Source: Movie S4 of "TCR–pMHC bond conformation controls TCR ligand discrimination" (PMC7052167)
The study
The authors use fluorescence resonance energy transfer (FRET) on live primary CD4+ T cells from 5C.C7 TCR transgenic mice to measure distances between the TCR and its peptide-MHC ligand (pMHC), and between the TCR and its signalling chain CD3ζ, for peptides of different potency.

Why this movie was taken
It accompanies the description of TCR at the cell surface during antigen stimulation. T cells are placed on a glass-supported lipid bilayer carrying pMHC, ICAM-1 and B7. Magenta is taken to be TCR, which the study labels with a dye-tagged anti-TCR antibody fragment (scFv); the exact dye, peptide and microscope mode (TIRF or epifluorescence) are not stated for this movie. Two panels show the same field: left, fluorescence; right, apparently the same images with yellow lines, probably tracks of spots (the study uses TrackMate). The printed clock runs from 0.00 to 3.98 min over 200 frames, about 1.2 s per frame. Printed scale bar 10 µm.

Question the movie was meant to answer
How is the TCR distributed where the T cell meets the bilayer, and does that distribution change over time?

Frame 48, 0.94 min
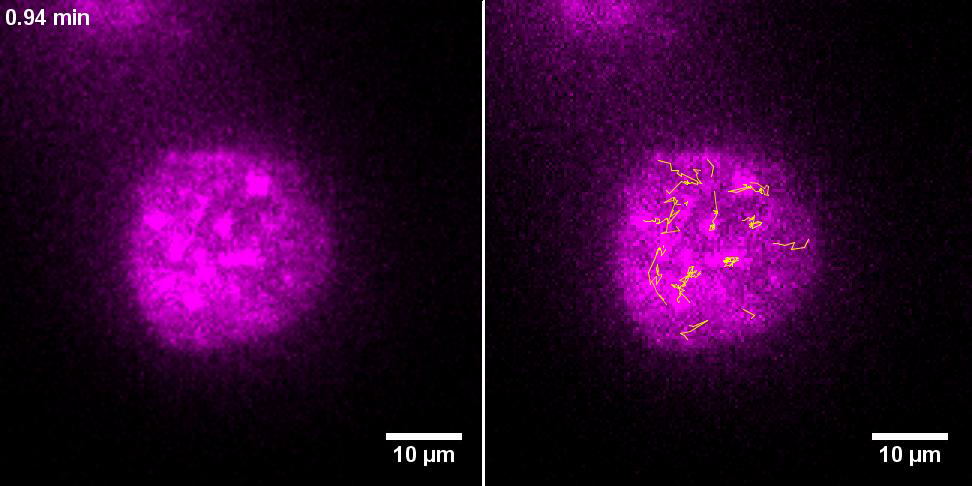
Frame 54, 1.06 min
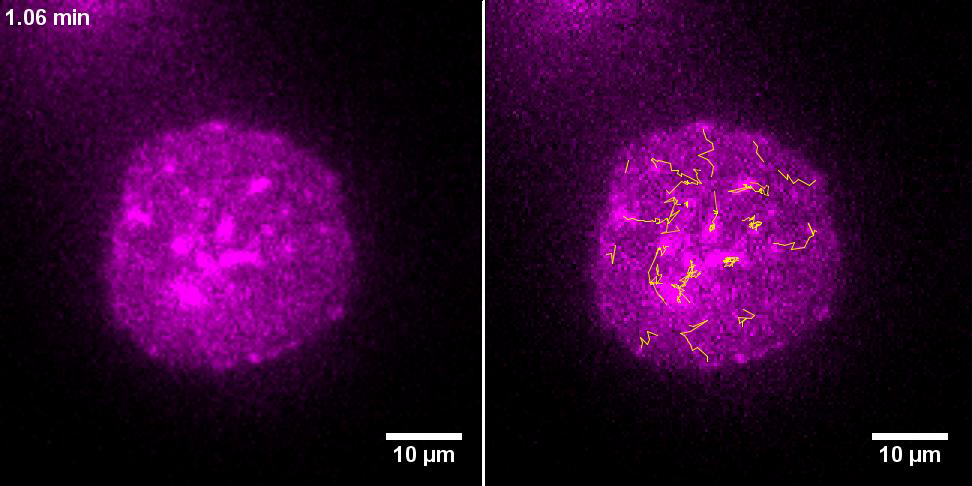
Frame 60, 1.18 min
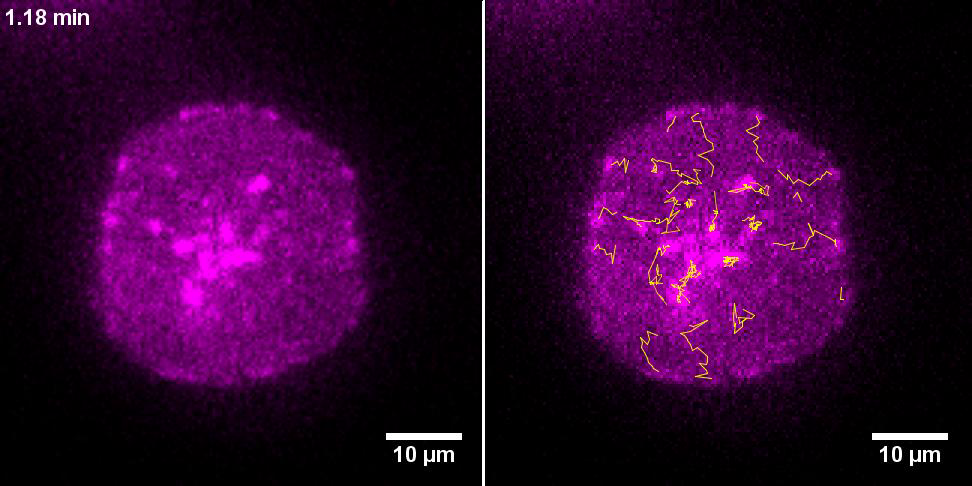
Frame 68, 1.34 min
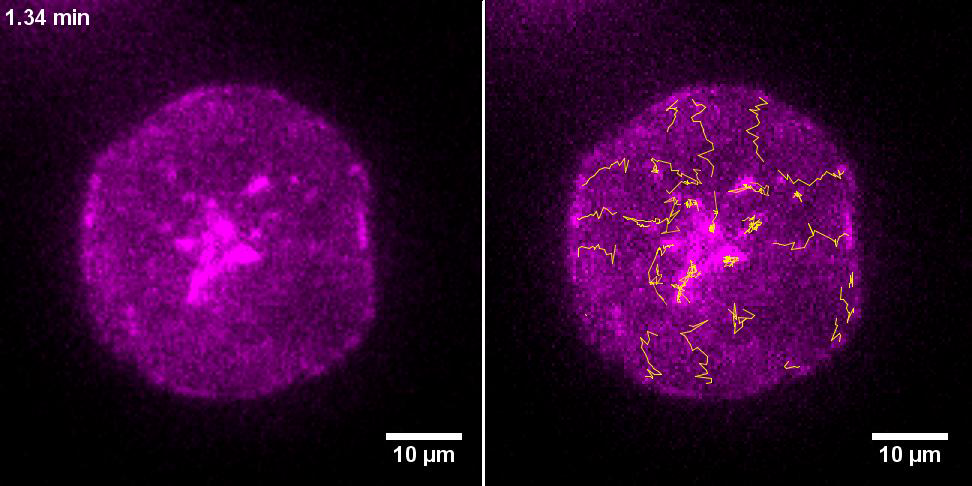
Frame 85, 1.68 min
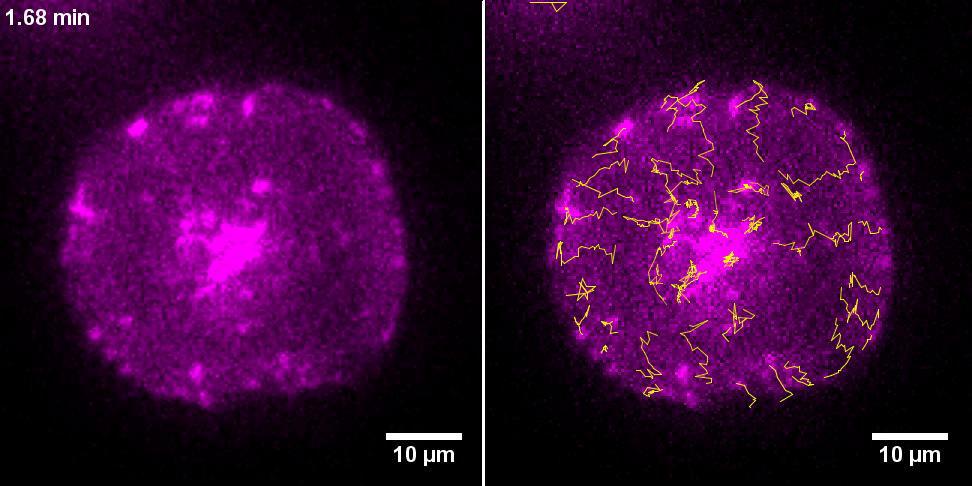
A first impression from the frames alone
The central TCR cluster is built mainly from patches present before spreading, before general inward transport. Frames: dense TCR patches present at 0.76-0.94 min keep their positions while the edge expands around them. They then bridge into a branched cluster (about 1.28-1.34 min) and compact by 1.68 min. Only one travelling focus visibly reaches the cluster by then. Known: cSMACs are usually explained by centripetal delivery of peripheral microclusters, although early central microclusters have been described. Inference: first-contact sites may fix where the cSMAC forms, and later transport only adds to this seed. Folded membrane beneath the cell body is the main alternative for the brightness.

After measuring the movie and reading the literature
Synapse core starts from early central receptor patches
In two filmed T cells, bright receptor patches under the middle of the cell drew together into a core while foci at the edge were still outside, but the patches moved inward, the core kept growing afterwards, and early central clusters were already known.

The tests that would settle this claim, marking the first patches and following their receptors, or adding a membrane dye, were not done and cannot be run on these movies. What follows concerns order and movement in two cells.

When a T cell settles on a surface carrying antigen, its receptors gather into microclusters and then into a central core, the cSMAC. The first reader proposed that the core is built mainly from patches that stay where they were before spreading.

Three parts of that fail. The patches move: 12 of 16 central tracks go inward, and in the mid zone 10 of 12 are already moving inward at frames 56-80. Their presence before spreading cannot be seen, because the centre is then a saturated haze. And the core at 1.68 min is not the final one: its area grows from 3,498 to 6,133 pixels by the end, while clipping hides part of the gain. 'Mainly' is not shown.

What remains is an order of events. Central patches converge into a core, from 7 bright components at frame 50 to 2 at frame 70, while 17 of 19 rim tracks still move outward. The rim turns inward at about frames 80-88. About two foci (1-3 across tracker settings, not simply one) come in from beyond 75 pixels before frame 86, and 5-6 do so later. Convergence is therefore itself inward movement, limited at first to the inner zone.

One of one suitable companion movie agrees, with a reservation. In MOESM6 central patches join between 1.1 and 1.4 min with foci still outside, but over 1.1-1.3 min outer bright area falls from 394 to 158 pixels and an arm reaches in from the image edge, so outer material contributes. Shift-corrected overlap of early inner patches with the later core is only 0.53-0.69.

The paper's Fig. 4a pictures the sequence without describing it; the text says clusters move from periphery to centre. Fig. 1b,c show a central core with potent ligand and none with null peptide, and ligand enriched in the core. That weakens the folded-membrane rival, although the null cells there are unspread and the images static.

The nearest opened paper already says that clusters form first at the centre and move inward after maximum spreading. What is left is small: inner patches converge before spreading ends. Two classic papers could not be opened. The printed scale bar gives a contact of about 46 µm, so lengths and speeds in micrometres should not be trusted.

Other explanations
1. One inward flow, no separate seed: inner clusters are transported while the rim still advances, and rim clusters follow later (about 50% as a full description; compatible with the first point above). For: 10 of 12 mid-zone tracks move inward in frames 56-80. Against: no inward flow at the rim then (17 of 19 outward).
2. Folded membrane beneath the cell body as main cause of the patches (about 10%). For: haze and out-of-focus neighbour; no membrane dye. Against: Fig. 1b,c show a central TCR core with enriched pMHC for K5 on bilayer but none with null peptide, although those null cells are unspread and the images are static. May explain brightness before frame 46.
3. Unresolved puncta or diffuse TCR feed the core (about 40% as a substantial part). For: r<50 excess doubles in frames 56-86 with about 2 tracked arrivals. Against: local background falls from 133 to 98, inflating the excess; raw mean rises only from 179 to about 192.
4. Clipped display alone creates the bridging (about 10%). For: 15-49% of central pixels clipped. Against: patch centres themselves converge.
5. Wholly rim-derived core. Against: most rim crossings come after frame 100, when a core exists.

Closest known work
PMC4923147 (opened), nearest: 'TCR-MCs are generated first at the center of the interface ... and then are increased over the entire interface as the T cells spread'; they move to the centre after maximum spreading and form the cSMAC; Krummel and Davis are credited with early central CD3ζ clusters. Same: central first, rim inward after spreading. Left as new: central patches converge while the rim still advances, so inner inward movement starts before maximum spreading.
PMC3421155 (opened): myosin IIA and cSMAC assembly; used for contact size.
PMC12936205 (opened): inward and outward microclusters; different question.
PMC4448150 (abstract only): TCR central within 1 min at killer T cell synapses.
PMC1626533 and PMC1373686: not in the open collection, so a precedent there cannot be excluded.

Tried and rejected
Right panel as unsaturated copy: same scaling. Low-threshold whole-cell mask: took in halo and incoming rim clusters. First kymographs: centred off the core, redone. One tracker setting: replaced by five, which changed 'one' early arrival to 1-3. Second cell in the field: centre outside the frame. Share of final core from early patches: not measurable because of clipping and dimming. Physical units: scale bar doubtful.

